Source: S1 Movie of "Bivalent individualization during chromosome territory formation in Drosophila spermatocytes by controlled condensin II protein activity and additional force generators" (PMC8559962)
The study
The authors use time-lapse imaging of Drosophila melanogaster spermatocytes to study how chromosomes are arranged in the nucleus before the first meiotic division, following centromeres, telomeres and satellite DNA in normal cells and in condensin II mutants.

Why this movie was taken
It is part of the basic description of normal (non-mutant) early spermatocytes, from testes dissected and cultured at 25°C. One nucleus is shown in a single panel. Green is Cenp-A/Cid-EGFP, which marks centromeres as dots; one dot can contain more than one centromere. Magenta is His2Av-mRFP, a histone marker that is weak and diffuse throughout the nucleus and stronger where there is chromatin. Each frame is a maximum intensity projection of a spinning disc confocal z stack (29 planes, 0.8 µm apart). Frames are 10 min apart, 18 frames, clock printed from 0 to 170 min. Scale bar 2 µm. Magenta display settings may have been adjusted over time to correct for bleaching.

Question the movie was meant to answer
Do the number, brightness and position of the centromere dots, and the distribution of chromatin in the nucleus, change over time, and if so how and when?

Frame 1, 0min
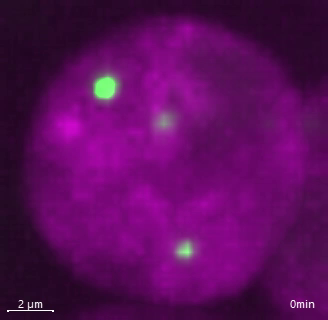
This is a primary spermatocyte nucleus in the long G2-like prophase before meiosis I, when the cell grows, transcribes heavily and sorts its chromosomes. A diploid male has eight replicated chromosomes: X, Y and pairs of 2, 3 and 4. Each has one centromere, built on Cenp-A/Cid nucleosomes and embedded in satellite-rich heterochromatin. Fly males pair homologs without recombination or a synaptonemal complex. In work on these cells, chromatin is first fairly uniform and then separates within a few hours into territories near the nuclear envelope, with condensin II contributing (PMC9359577). The movie asks whether centromere associations and chromatin layout are stable or changing in a normal nucleus.

Now the centromeres are grouped: only three Cid dots represent what should be eight centromeres. One is very bright and probably a cluster of several; one is moderate and one faint, perhaps holding fewer centromeres. Brightness is not a count, since Cid content can differ between chromosomes and the brightest dot is saturated. The dots lie micrometres apart, so the centromeres are not all in one cluster, though a projection hides their depth.

His2Av shows chromatin still spread broadly through the nucleus, about 12 µm across, without clearly separated territories. A compact focus about 2 µm from the brightest dot may be dense heterochromatin. Cid also forms a very weak diffuse pool nearly 5 µm across in a slightly histone-poor region. This is probably the nucleolus, where spermatocytes are known to hold some Cid (PMC4852514). In projection the faint dot touches it and the brightest dot lies outside it.

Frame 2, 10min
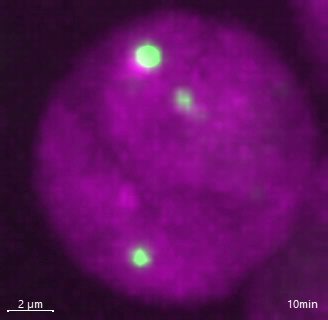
The nucleus, or its contents as a whole, has turned by nearly 30°, while the centromere groups have stayed separate. All three Cid dots shift about 1.4-2.2 µm and swing 27-28° in the same sense around the nuclear centre, and the weak Cid pool of the probable nucleolus turns about 30° with them. That pattern is easier to explain by turning of the whole interior, perhaps driven by the cytoskeleton, than by three centromere groups travelling independently. Their projected spacings also change modestly, as a tilt out of the image plane could produce, so this is not evidence that they are dispersing.

The faint centromere group now has a weak extension on one side. It may hold two or more centromeres that are loosely associated or coming apart, but a new viewing angle could also reveal them. All three Cid dots look brighter than before, the faint one about twofold, so this gain may be partly a focus effect and does not show Cid loading.

A dense His2Av focus now abuts the brightest Cid dot. If it is the one seen earlier, pericentromeric heterochromatin may have moved closer or simply overlaps in projection. Elsewhere chromatin remains diffuse, without clear territories.

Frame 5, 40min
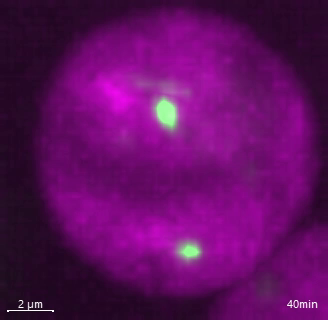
The brightest centromere cluster has shifted relative to the other groups and now lies at the edge of the probable nucleolus, marked by the weak diffuse Cid pool. In projection it was about 4 µm from the nucleolar centre at 20 min, 3 µm at 30 min and 2.4 µm at 40 min. The moderate dot barely moves at 20-30 min, and from 30 to 40 min the cluster fits a common rotation poorly. Independent movement toward the nucleolus is therefore likely, although rolling through depth could add to the change and can shorten a projected distance.

The brightest and faint Cid dots cross past each other on the way. At 40 min the strong dot by the nucleolus is most likely the old bright cluster, now elongated, while the faint group has spread into weak patches about 2 µm across. Movement during the z stack could smear these signals, so centromere separation is only tentative.

The dense His2Av focus lies between the two groups at 20 min and beside the faint one at 30 min, so its earlier contact with the bright cluster was probably projection or transient.

Chromatin now lies in two broad masses, each with a strong Cid dot, across a clearer poor band. This may be early territory separation, but a similar gap was already visible from another angle.

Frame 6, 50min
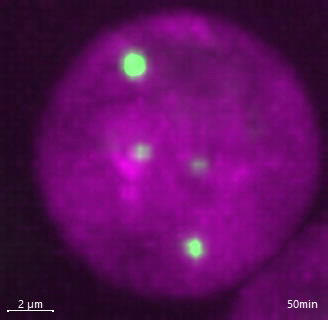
The weak centromere group now resolves into two separate Cid dots about 2.5 µm apart, making four in all. This strengthens the case that at least two centromeres, or small groups of them, were loosely associated there and have come apart, though a new viewing angle could also have widened the gap. Whether they belong to homologs or to different chromosomes cannot be told.

The nuclear contents are probably still rolling. The brightest cluster and the weak pair move about 2-3 µm in opposite directions, as opposite faces of a turning nucleus would, while the moderate dot near the rim, where rolling runs mostly through depth, barely shifts. The dense His2Av focus travels with one weak dot, so it may be heterochromatin of that chromosome.

The brightest cluster is large and round again, so its elongation at 40 min was probably motion or orientation, not loss of centromeres. The two chromatin masses across a poor band have not persisted, which weakens the reading of early territory separation.

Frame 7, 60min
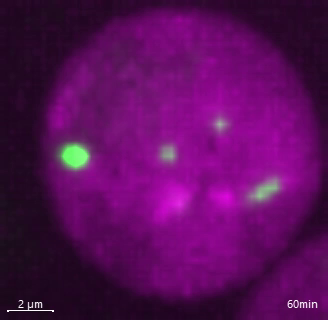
The nuclear contents have turned mainly in the image plane, faster than before. The brightest Cid cluster and the moderate dot swing about 55-65° in the same sense around opposite sides of the nucleus, covering roughly 4-5 µm in 10 minutes. The probable nucleolus, the weak pool of Cid beside the brightest cluster, swings by a similar angle. The weak pair's axis also turns, the rim chromatin patch appears to follow, and the outline holds. Bulk rotation explains this better than independent centromere travel. The cytoskeleton may drive it, but nothing labelled here reports the force.

The weak pair stays about 2.6 µm apart despite the turn, supporting two truly separate centromere groups. The moderate group is now a two-lobed rod, about 1.8 µm long, with a lower peak but almost unchanged total Cid signal, so it may contain centromeres that are loosening rather than losing Cid. Smearing during the stack could contribute, although the other dots remain compact.

The dense His2Av focus now lies about 2 µm from the nearest weak dot, with a second focus beyond it, weakening my suggestion that it belongs to that chromosome. Chromatin remains diffuse, without clear territories.

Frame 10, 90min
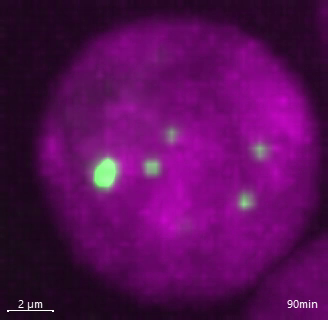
The moderate centromere group has probably come apart, raising the number of distinct Cid groups from four to five. By 70 min the two-lobed rod is gone and two compact dots lie over 3 µm apart, one beside the dense His2Av focus. They remain separate through 90 min, now about 2.3 µm apart. This supports loosening at 60 min rather than smearing. A centromere group previously hidden in projection is possible, but the loss of the rod as the extra dot appears favours splitting.

The brightest cluster stays large and bright, changing only its elongation, so any centromeres grouped there show no sign of separating. Five groups for eight expected centromeres means some are still associated; homologs cannot be told from non-homologs.

Between 80 and 90 min the nuclear contents probably rolled: the likely original weak pair moves one way, the cluster and new pair the other. The shrinking spacings therefore need not mean re-association. The dense His2Av focus has become diffuse by 90 min, perhaps through reorientation, and no clear territories have formed.

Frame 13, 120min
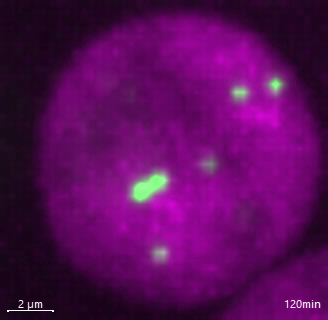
The brightest centromere cluster now shows that it contains at least two Cid groups. Its oval signal resolves into two lobes by 100 min, almost parts at 110 min, then joins again. The lobe centres stay roughly 0.7-1.1 µm apart, with saturation limiting the estimate, so they are probably still tethered by heterochromatin or homolog pairing rather than steadily separating, and reorientation could have revealed them. My reading that elongation at 40 min was only motion or orientation is less secure: it may have reflected this two-part structure. The cluster stays at the edge of the weak Cid pool of the probable nucleolus. In other work the X and Y chromosomes associate with the nucleolus and their centromeres are often the brightest (PMC4852514), so the cluster may hold the sex chromosome centromeres.

The other four dots persist, giving about six resolvable groups. One pair stays about 1.5 µm apart beside dense His2Av signal, while the other two weak dots end over 4 µm apart. These look independent of one another, although their identities are ambiguous at 110 min, when one lies against the cluster.

The close pair and rim chromatin turn in the same net sense as the cluster and nucleolus on the opposite side, supporting continued bulk turning. Chromatin is richer around the close pair and near the cluster, with a poorer region between: possible territories, but not yet a lasting separation.

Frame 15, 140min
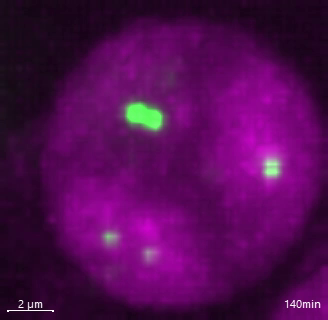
The chromatin now sorts into distinct masses more clearly than before, strengthening the case for emerging chromosome territories. Already at 130 min and more so at 140 min, the contrast between rich and poor regions exceeds that at 120 min. By 140 min one peripheral mass holds the close centromere pair and another the two weak Cid dots, with thinner chromatin around the bright cluster and a poor centre between them. Each mass may be a paired large autosome. The cluster lies over the weak Cid pool of the probable nucleolus, as sex chromosome centromeres would, since X and Y pair through rDNA; the fourth chromosomes usually join them (PMC9359577). The labels still cannot prove identities. My view that the weak dots look independent is weakened: they are now about 1.8 µm apart in one region.

After 130 min the cluster and the close pair each move about 4 µm in the same rotational sense, while the weak dots shift less. One tilted rotation accounts for the centromere dots and the nucleolus to within about 0.2 µm, so bulk turning is the better explanation than independent cluster movement. The pair nearly merges, through re-association or alignment in depth. The cluster rounds up, then shows two lobes again, still about 0.7-0.8 µm apart, so its centromeres are not steadily separating.

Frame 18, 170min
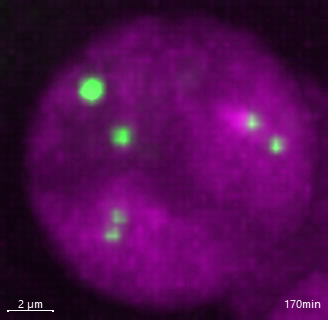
The brightest centromere cluster has now come apart. Its two lobes, under 1 µm apart at 140 min, become separate Cid dots over 2 µm apart by 150 min and stay so through 170 min, ending about 2.4 µm apart. The jump within 10 minutes, then persistence, suggests a lost connection, though some apparent widening could come from tilt. The larger dot stays very bright and may still hold several centromeres. Both dots remain over the weak Cid pool of the probable nucleolus, so they have separated without leaving that region.

The other two pairs loosen and tighten in projection: the close pair appears single at 150 min but is again about 1.5 µm apart at 170 min, so it had not stably re-associated, while the weak dots remain within about 1.2 µm. Six Cid groups now lie as three pairs.

Two richer chromatin masses, each holding a weaker pair, persist around the poor centre, strengthening the territory reading. The layout matches the three territories known from later spermatocytes: chromosome 2, chromosome 3, and X, Y and usually 4 together (PMC9359577). Nucleolar X and Y centromeres often carry the brightest Cid signals (PMC4852514). The weaker pairs are thus probably the homologous centromeres of 2 and 3, and the bright dots sex chromosomes with or without the fourths, although none of these identities is labelled.

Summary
This primary spermatocyte nucleus, in prophase before meiosis I, breaks up centromere associations while its chromatin sorts into separate masses. Three Cid dots at 0 min stand for an expected eight centromeres, and each appears to give rise to one pair. The faint group looks spread at 40 min and is two dots by 50 min. The moderate group is a two-lobed rod at 60 min and two dots from 70 min. The brightest cluster shows two lobes from 100 min and separates at about 150 min. In the first two splits the daughter dots together are about as bright as the group before, allowing for frame-to-frame variation, so splitting is likelier than hidden centromeres coming into view. By 170 min six Cid groups lie as three loose pairs, so at least one dot probably still holds several centromeres.

A weak Cid pool nearly 5 µm across probably marks the nucleolus, where Cid accumulates in spermatocytes (PMC4852514). The brightest cluster reaches its edge by about 30-40 min: it lies up to 5 µm from the pool's centre before then and within about 3.4 µm in later views, and its two dots end over the pool.

The contents also turn as a whole, fastest at 50-60 min and 130-140 min, by an unknown force. Chromatin starts diffuse; from 130-140 min two richer peripheral masses, each with a dimmer pair, flank a poor centre. In other work the three territories are chromosome 2, chromosome 3, and X, Y and usually 4 (PMC9359577), which fits two autosomal masses and a nucleolar sex chromosome region.

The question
The movie answers partly. Centromere number clearly changes: three dots (0 min), four (50-60 min), five (70-90 min), six (100-120 min, two still joined; fully apart 150-170 min). Brightness redistributes as groups split, but saturation and projection prevent counting centromeres; one dot remains very bright. Positions change throughout, much of it bulk rotation, but the brightest cluster's approach to the nucleolus is probably real relative movement; partners settle into three regions. Chromatin goes from broadly diffuse to regional masses: its spatial variation is about 13-17% of the mean until 120 min and 20-22% from 130 min. The gap at 40 min did not last, so territory formation is visible but incomplete. One nucleus cannot establish typical timing, chromosome identities or mechanism.

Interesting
1. The nuclear contents turn by tens of degrees within 10 minutes, nucleolus included. Dynein or microtubule forces could drive this and might help chromosomes disentangle; whole-cell rolling or culture could also cause it. I am fairly sure of the turning, unsure of its cause and function. Faster 3D imaging with nuclear envelope and cytoplasmic landmarks, plus colcemid or dynein knockdown, would test it.

2. Centromeres part in steps, yet partners mostly stay within about 1-2.5 µm, with excursions to 3.4 and 4.4 µm. If my tracking through the rolls is right, each starting group becomes one pair in one region, so these groups may already have been separate bivalents and the steps may be homologous centromeres letting go while arms stay linked. Homologous centromeres are known to end 3-4 µm apart at meiosis I entry (PMC9359577). I am fairly sure of the steps, less so that the partners are homologs. Chromosome-specific satellite probes, live or by FISH after imaging, would tell.

3. The brightest cluster separates last and unequally, in thinner chromatin at the probable nucleolus. X and Y pair through rDNA, and in most spermatocytes the brightest Cid dots are X, Y or both (PMC4852514), so it probably holds the sex chromosome centromeres, perhaps with the fourths. Its lasting link could then be rDNA or strong heterochromatin; that part is a guess. X, Y and fourth chromosome labels, a nucleolar marker and unsaturated Cid measurements would test it.

